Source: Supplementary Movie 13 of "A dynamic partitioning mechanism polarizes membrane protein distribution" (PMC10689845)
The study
The authors use live imaging, mainly of the amoeba Dictyostelium discoideum, to ask how different kinds of membrane protein come to be distributed over the plasma membrane, and whether this involves exchange with the cytosol.

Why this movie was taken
It is one of a set of global stimulation tests, in which the chemoattractant cAMP is added to the whole chamber to activate all the cAR1 receptors. The protein followed here is cAR1 itself, a transmembrane cAMP receptor. Developed cells are pre-treated with 5 µM Latrunculin A, which blocks actin polymerization and immobilizes them. Two panels show the same cell: left, green, most likely cAR1 (GFP-tagged elsewhere in the paper); right, magenta, most likely PHCrac-mCherry, a sensor that binds the lipid PIP3 and so reports signalling activity. Confocal imaging, one frame every 2.5 s. The printed clock is in seconds, from -30 to 95; 10 µM cAMP is added at time 0. Scale bar probably 10 µm (the paper's default).

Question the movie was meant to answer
Where in the cell are the receptor and the PIP3 sensor before and after cAMP is added, and does either distribution change over time?

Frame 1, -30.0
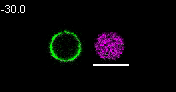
The cell is unstimulated: its receptor is in place around the whole surface, but the pathway behind it is quiet. This is a developed Dictyostelium amoeba, which normally crawls up cAMP gradients. cAMP binding to cAR1, a seven-pass membrane protein, is known to release G-protein subunits that act through Ras and PI3-kinase to make PIP3 on the inner leaflet of the membrane, while PTEN removes it. PHCrac carries a PH domain that binds PIP3, so it shuttles from cytosol to membrane when the lipid appears. Latrunculin has removed the actin that would shape and move the cell, which fits its nearly circular outline about 8 µm across, so shape change should not confound the readout.

The signal taken to be cAR1 forms a continuous rim with almost none inside, as expected of a protein anchored in the bilayer; its modest unevenness shows no clear pole. The PIP3 sensor instead fills the interior and has no rim, so PIP3 is probably low; its graininess is mostly detector noise. Adding cAMP everywhere should activate receptors on all sides at once. The test is whether cAR1 stays on the membrane while the sensor, serving as proof of signalling, relocates.

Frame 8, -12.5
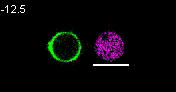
The cell is still at rest, with cAR1 held in the plasma membrane and PIP3 signalling quiet, but its surface is not perfectly static. The receptor rim has been heavier along two broad stretches since the recording began; on one of them it thickens further and bulges slightly outward from about -17.5 s, reaching its strongest at -12.5 s, so this is more than frame-to-frame flicker. The PIP3 sensor shows no matching enrichment there, which argues against a spontaneous signalling patch. The likeliest cause is a small membrane fold or tiny protrusion putting more bilayer into the optical section, rather than receptors clustering within flat membrane; a membrane dye would separate the two.

Elsewhere the rim stays continuous and the cytosol nearly free of cAR1. The sensor stays cytosolic, apart from a rounded pocket just under the membrane that excludes it. The pocket is present in every frame from about -22.5 s, at nearly the same place, and is about 1.6 µm wide by -12.5 s. It is probably a vacuole, since cAR1 runs over it without a break. Neither the local thickening nor the pocket can later be counted as a response to cAMP, because both precede it.

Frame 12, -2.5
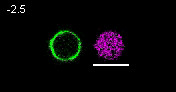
The cell is still unstimulated in the last frame before cAMP, with cAR1 in the plasma membrane and the PIP3 sensor in the cytosol. The local thickening of the receptor rim has partly relaxed: it is broad at -10 s, flatter at -7.5 s, slightly raised again at -5 s and thinner by -2.5 s, although that side remains heavier. No cAR1 builds up in the cytosol as it subsides, so there is no sign of bulk internalization. A small fold flattening or leaving the optical section fits better, though lateral spreading of receptors cannot be excluded.

From -10 to -2.5 s the sensor is also somewhat brighter in the outer cytosol beneath the same side, by roughly 25 to 40% over the rest of the margin. It is spread over about 1 µm rather than drawn into a thin membrane line, so extra cytosol in the bulge is as likely a cause as a weak, local PIP3 rise. No rim forms around the cell.

The sensor-poor pocket, still clear at -10 and -7.5 s, is gone by -5 s after lasting at least 15 s. A contractile vacuole that emptied at the surface would explain this, as would drift out of focus; no discharge is resolved. The baseline is therefore a quiet one with small, local fluctuations.

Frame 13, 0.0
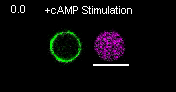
The cell has just been given cAMP and shows no signalling response yet, but it has been physically disturbed. The receptor still rings the whole plasma membrane with little in the cytosol, and the PIP3 sensor still fills the interior without a rim. The pattern of heavier and thinner receptor stretches, steady for the previous 27 s, changes abruptly in this one frame: the most prominent patch weakens, and a second heavy stretch thins while the adjoining membrane thickens, roughly as if the cell had turned by about 40°. The two channels also sit slightly out of register here, as they would if the cell were moving while being scanned. Adding the cAMP solution probably nudged or rolled this loosely held, actin-free cell, or brought a different section of it into focus. Receptors redistributing over several micrometres of membrane within 2.5 s, ahead of any PIP3 response, is much less likely.

The lack of signalling is expected so early, because the cAMP must mix and reach the cell, and receptor occupancy is not itself visible. In other work on latrunculin-treated cells, the Ras response peaks within a few seconds and sooner at higher doses (PMC4859573), while PHCrac recruitment by a weak 10 nM stimulus peaks at 16 s (PMC3795335). The receptor pattern from this frame onward should be compared with this frame, not with the earlier ones.

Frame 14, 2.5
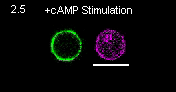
The cell has begun to respond: within 2.5 s of cAMP addition, the PIP3 sensor is leaving the cytosol for the plasma membrane. It now forms a rim around most of the surface, while the cytosol outside one bright region loses about two thirds of its sensor signal, so existing sensor is probably being captured by newly made PIP3. Rapid diffusion across this small cell makes such a quick shift plausible. Recruitment on several sides fits receptors activated all round, and it proceeds with actin assembly blocked.

One rounded interior region, about 2.4 µm across, keeps its sensor and now stands out roughly threefold from the depleted cytosol. It is probably the nucleus, which a small fusion protein can enter but leaves more slowly through nuclear pores; an internal PIP3-bearing compartment is less likely but not excluded.

cAR1 remains a continuous membrane rim with no more inside than before cAMP, and its heavier and thinner stretches are largely those seen at 0 s, before the sensor moved. Signalling has therefore started without visible receptor movement between membrane and cytosol; whether the sensor has reached its peak is still unknown.

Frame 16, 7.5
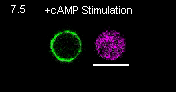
The cell is already ending its first PIP3 response, although cAMP should still surround it. The sensor's rim weakens by 5 s but is still detectable, with the cytosol partly depleted; by 7.5 s the sensor has refilled most of the interior with no clear rim, so PIP3 has probably fallen too low to hold it. The return is not quite complete: cytosol outside the presumed nucleus is still about 20% below its resting level, and a sensor-poor area remains on one side, either the last to refill or a vacuole. A cell that shuts off a response under constant stimulus is adapting. In other work this involves declining Ras and PI3-kinase activity while PTEN and other phosphatases remove PIP3; which of these acts here is not visible. The strongest sampled recruitment is at 2.5 s.

The presumed nucleus stands out less as sensor refills the cytosol around it, which fits a compartment that exchanges slowly.

cAR1 still rings the membrane in nearly the same pattern as at 2.5 s, with no cytosolic build-up. Bulk receptor internalization therefore does not explain the shut-off, which probably lies downstream of cAMP binding. In other work, this fast PI3-kinase response adapts normally even when cAR1 cannot be phosphorylated (PMC3795335).

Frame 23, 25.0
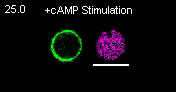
The cell stays adapted: PIP3 signalling does not visibly restart up to 25 s, although its receptors remain at the surface and no washout of cAMP is indicated. The PIP3 sensor stays cytosolic with no rim or lasting membrane patch. In other work, actin-free cells can produce PIP3 waves on their own, at least in caffeine (PMC6432713), but none is evident here.

The presumed nucleus is still about one and a half times brighter than its surroundings at 10 s and blends in by about 12.5 to 15 s. The cytosol is back near its resting level by about 17.5 s, when the sensor-poor area left on one side has also gone. The nucleus losing its contrast only as the cytosol recovers fits slow exchange of the sensor through nuclear pores.

From about 12.5 s, a second sensor-poor pocket about 1.3 µm wide appears just under the membrane and persists to 25 s. It shifts along the edge by roughly 25° over this time. The presumed nucleus and some of the receptor pattern shift the same way by 15 s, so part of this is probably the loosely held cell turning a little. cAR1 runs unbroken over the pocket, so it is probably a vacuole, perhaps contractile, rather than an indentation of the surface.

cAR1 remains a continuous rim with no cytosolic build-up.

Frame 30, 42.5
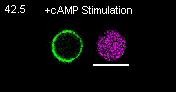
The cell remains adapted: 42.5 s after cAMP was added, the PIP3 sensor is still spread through the cytosol with no rim, and the brief bright grains near the edge or centre do not persist between frames. The second phase of PIP3 patches reported in other work has therefore not appeared here, although small or weak patches could be lost in the sensor's noise.

The sensor-poor pocket under the membrane, clear at 25 s, is gone by 27.5 s. Such a quick loss fits a contractile vacuole discharging, but drift out of the optical section would look the same. The sensor also thins along one stretch of the cell edge from about 35 s, too faintly to call a new vacuole.

cAR1 stays a continuous rim, with its usual heavier side and no cytosolic build-up. Prolonged exposure to cAMP has thus not visibly driven the receptor inward or gathered it at one pole.

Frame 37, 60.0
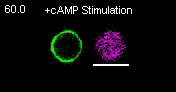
The cell remains adapted at one minute, but it probably keeps running its water-expelling machinery. A sensor-poor pocket reappears under the membrane where the sensor had thinned faintly since about 40 s: it is visible at 47.5 s, less distinct at 50 s, clearest at 55 s at about 1.3 µm wide, fading at 57.5 s and gone by 60 s. Similar pockets vanished around -5 s and 27.5 s, so losses recur roughly every 30 s. That favours a filling and emptying contractile vacuole over drift out of focus, although fusion with the surface is not resolved. In other work, labelled contractile vacuoles in Dictyostelium placed in water last about 33 s on average (PMC7262877).

cAR1 runs unbroken over the pocket. At 60 s that stretch of membrane looks slightly flattened and the adjacent side heavier. Much of this change is what a brief turn of the cell by about 15° would give; a small surface deformation after the emptying is also possible, and one frame cannot decide.

The PIP3 sensor forms no rim or lasting patch, so the change has no detectable signalling counterpart. cAR1 shows no sustained build-up in the cytosol.

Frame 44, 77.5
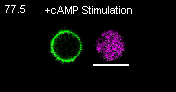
The cell stays adapted and is probably refilling its vacuoles. The PIP3 sensor remains cytosolic with no rim or lasting patch through 77.5 s, so continued cAMP has still not visibly triggered a second PIP3 phase.

Two separate sensor-poor pockets now lie just under the membrane on the receptor-heavy side, one of them close to the site of the pocket lost at 60 s. Both are hard to tell from noise up to about 72.5 s, but clearer at 75 and 77.5 s. Dictyostelium can run more than one contractile vacuole at a time, so two filling bladders are plausible. If the roughly 30 s rhythm is real, they should disappear near 90 s, which would be a useful test of the vacuole reading.

cAR1 runs over the pockets without a break, and no receptor builds up in the cytosol. The flattening and thickening seen at 60 s do not develop further, so they were probably minor movement of the cell or its surface, not receptor clustering.

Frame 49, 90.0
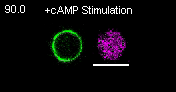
The cell remains adapted at 90 s: the PIP3 sensor stays in the cytosol without a rim or lasting patch, and cAR1 stays in the membrane without building up inside. With cAMP presumably still present, this makes receptor loss from the surface an unlikely reason for the silence.

The two sensor-poor pockets under the receptor-heavy side are deepest at 80 and 82.5 s, at about 1.5 to 1.8 µm wide. They then shrink or fade, but traces of both remain at 87.5 and 90 s. The vacuole prediction is therefore nearly met in time, with the loss under way but not finished by 90 s. Both pockets hold roughly their places on the edge while they fade, as expected of two vacuoles emptying; drift through the section could look similar.

The heavier receptor rim bulges slightly at 85 s and looks thinner by 90 s. Most of that later change is matched by a turn of the cell of about 15°, so the receptor need not have moved within the membrane. No cytosolic cAR1 appears, so internalization is not indicated.

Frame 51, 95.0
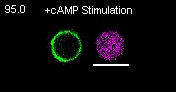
The cell ends the recording still adapted: the PIP3 sensor remains spread through the cytosol at 92.5 and 95 s, with no rim or patch that lasts between frames. The sensor-poor pockets are gone by 92.5 s. Pockets were thus lost near -5, 27.5, 60 and 92.5 s, a spacing of about 32 s close to the lifetime of contractile vacuoles in other work (PMC7262877), so the vacuole reading is strengthened although no discharge is resolved. The heavier stretch of cAR1 thickens again slightly, less than it did before cAMP and without matching sensor recruitment, so a shifting fold or a small turn of the cell remains the likelier reading.

Over the whole movie, the two proteins behave differently. The sensor moved to the membrane within 2.5 s of cAMP and had mostly returned by 7.5 s, as expected of a cytosolic protein reversibly held by a lipid. cAR1, anchored through the bilayer, stayed around the whole surface before, during and after that response, and its interior signal did not rise. Signalling and adaptation therefore needed no visible exchange of receptor with the cytosol. A steady rim cannot exclude lateral diffusion or slow, balanced recycling of cAR1, and saturating cAMP is known to internalize some cAR1 within minutes (PMC3795335), which 95 s may be too short to show.

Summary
This latrunculin-treated amoeba senses cAMP through cAR1, a receptor that spans its plasma membrane. In other work, bound cAR1 acts through G proteins, Ras and PI3-kinase to make PIP3, and phosphatases then remove it. PHCrac binds PIP3, so its move from cytosol to membrane reports signalling.

From -30 to 0 s the cell was quiet, with cAR1 around the whole surface and the sensor in the cytosol. By 2.5 s after cAMP addition, the sensor had formed a rim around most of the cell and the cytosol outside the presumed nucleus had lost about two thirds of its signal. The rim was weaker at 5 s and no longer clear at 7.5 s, with the cytosol still about 20% short, although cAMP was presumably still present, so the cell had adapted. No lasting second wave appeared up to 95 s. cAR1 remained a continuous rim throughout, and its interior signal did not rise. The rim was unevenly heavy from the start. Its pattern changed abruptly at 0 s, before the sensor moved, probably because adding cAMP turned the cell or changed the section in view. Signalling and adaptation thus needed neither actin assembly nor visible exchange of receptor with the cytosol.

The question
Before cAMP, cAR1 lies around the plasma membrane and the PIP3 sensor lies in the cytosol (-30 to 0 s). After cAMP, the sensor moves transiently to the membrane (2.5 s) and returns to the cytosol (5 to 7.5 s, complete by about 17.5 s), where it stays to 95 s. cAR1 keeps its membrane distribution in every frame, including those when the sensor proves that signalling is under way.

The movie answers this clearly for membrane against cytosol in one cell and one optical section. It is only partial for finer behaviour: the disturbance at 0 s prevents a before-and-after comparison of where along the rim cAR1 is densest, sampling every 2.5 s may miss the true peak, noise could hide weak patches, and a steady rim cannot exclude lateral diffusion or balanced recycling. Internalization of cAR1, reported within minutes of strong stimulation (PMC3795335), could also come later than 95 s.

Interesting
First, a rounded interior region about 2.4 µm across kept its sensor at 2.5 s and blended in only by about 12.5 to 15 s. It is probably the nucleus, exchanging sensor slowly through its pores; confidence is moderate. A nuclear marker would test its identity, and photobleaching it would measure the exchange.

Second, sensor-poor pockets 1.3 to 1.8 µm wide formed under the membrane, with cAR1 unbroken over them, and vanished near -5, 27.5, 60 and 92.5 s. They are probably contractile vacuoles still working without actin assembly, since the spacing of about 32 s is close to the 33 s lifetime reported for labelled vacuoles in cells in water (PMC7262877). Confidence is moderate, because two pockets shared the last cycle and no discharge is resolved. A vacuole marker such as dajumin, with changes in osmolarity, would test this.

Third, the PIP3 rim was lost within 7.5 s, with no visible second phase. In two companion movies of the same test, sensor recruitment peaked at 5 s and was fading by 7.5 to 10 s, so this cell is fast but not unusual. Rapid adaptation downstream of cAMP binding is likely, since receptors stayed at the surface and, in other work, this adaptation does not need cAR1 phosphorylation (PMC3795335). Imaging Ras activity and PTEN in many cells, with a second, higher cAMP dose, would help.

